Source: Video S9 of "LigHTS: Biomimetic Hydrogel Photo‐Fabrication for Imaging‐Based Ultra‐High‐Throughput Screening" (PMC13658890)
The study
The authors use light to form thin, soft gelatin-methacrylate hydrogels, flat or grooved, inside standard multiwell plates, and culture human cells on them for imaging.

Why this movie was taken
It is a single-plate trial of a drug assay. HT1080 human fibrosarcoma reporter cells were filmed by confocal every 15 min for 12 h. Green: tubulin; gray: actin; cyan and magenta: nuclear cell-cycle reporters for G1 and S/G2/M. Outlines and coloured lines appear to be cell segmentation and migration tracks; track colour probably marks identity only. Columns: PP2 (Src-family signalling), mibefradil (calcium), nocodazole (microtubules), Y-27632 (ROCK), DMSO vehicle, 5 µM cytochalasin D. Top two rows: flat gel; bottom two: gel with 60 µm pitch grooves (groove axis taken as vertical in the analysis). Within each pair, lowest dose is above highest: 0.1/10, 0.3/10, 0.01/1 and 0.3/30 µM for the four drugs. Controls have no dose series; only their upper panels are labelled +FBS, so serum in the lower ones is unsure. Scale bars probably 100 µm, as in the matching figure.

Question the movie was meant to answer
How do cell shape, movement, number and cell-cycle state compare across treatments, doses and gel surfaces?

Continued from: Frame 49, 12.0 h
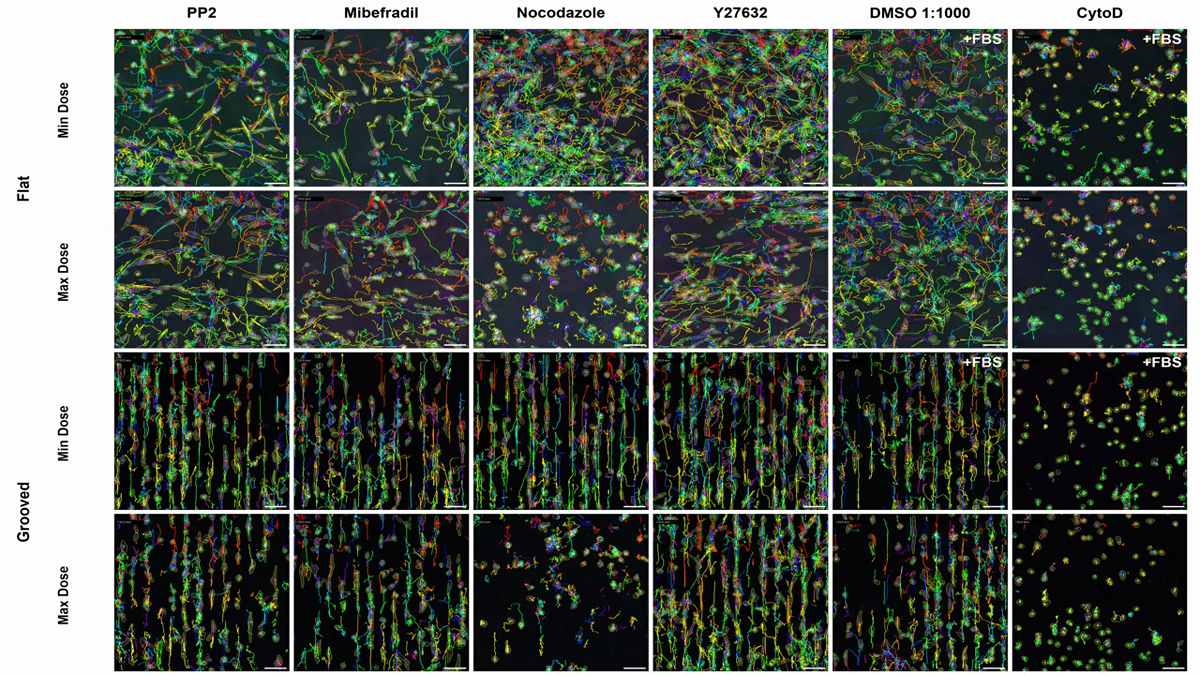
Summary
HT1080 cells migrate by pairing actin protrusion and adhesion with actomyosin contraction, while microtubules help maintain a front and rear. At 0 h, control cells on grooves were already aligned, high-dose nocodazole cells rounded and high-dose Y-27632 cells slender. Cytochalasin D cells, many still extended, collapsed by 1.5 h in the upper wells and by 3 h in the lower ones, and mostly stayed compact. From 1.5 to 12 h, cells in DMSO, PP2, mibefradil, Y-27632 and low-dose nocodazole accumulated displacement, mainly along the axis on grooves and in many directions on most flat gels. High-dose nocodazole cells partly respread on flat gel by 1.5-3 h but made only short, crooked excursions. Clusters formed on both surfaces: on grooves by about 7.5 h, and on flat gel from a group already dense at 6 h that compacted at 9-10 h. On grooves, a few short axial tracks appeared from 3 h. Actin dynamics therefore seem necessary for substantial travel, and microtubules for making it persistent. Cytochalasin D cells were not wholly still: by 6 h a few left short tracks in all four wells.

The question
The movie answers this partly. Shape and movement are clearest: the 0 and 3 h frames show cytochalasin D collapse, nocodazole's strong dose difference and high-dose Y-27632 elongation; 6-12 h show that these modes last. Grooves orient migration in most treatments, weakly in high-dose nocodazole and hardly in cytochalasin D once it has collapsed. PP2 and mibefradil cause no arrest at either dose; smaller effects on speed or persistence need track measurements. The authors state that vehicle and cytochalasin D wells received serum; whether the drug wells did is not stated here, so small differences from DMSO may not be drug effects. Cell number is unresolved because starting densities differ and new tracks may reflect division, entry or broken tracking. Cell-cycle state is essentially unanswered because overlays hide the reporters. Replication cannot be judged from one plate.

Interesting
1. A few collapsed cytochalasin D cells still move from about 6 h, in labelled and unlabelled wells alike and more visibly on the denser flat gels. Incomplete actin block, pushing within clumps or swapped identities could explain it. Moderate confidence in the tracks, low in the cause. Test sparse cells with live actin imaging, a dose series and drug washout.

2. High-dose Y-27632 cells on flat gel are elongated and share an orientation throughout. PP2 cells on flat gel also include long cells, but more clearly at the low than the high dose; isolated high-dose cells are about as elongated as DMSO cells. Src inhibition therefore need not be the cause, and serum, density or gel could matter. High confidence in the Y-27632 shape, low in any PP2 effect. Test sparse cells on rotated gels with matched serum, paxillin imaging and Src-activity readouts.

3. High-dose nocodazole cells cluster on both flat and grooved gel, while late in the film a few cells on flat gel stretch into thin, curved shapes. Poor separation after contact, adhesion or failed division could explain the clusters; extension without a stable axis could explain the stretching. Low confidence, from a few groups. Test several densities without overlays, following nuclei and junction markers, and wash out the drug.

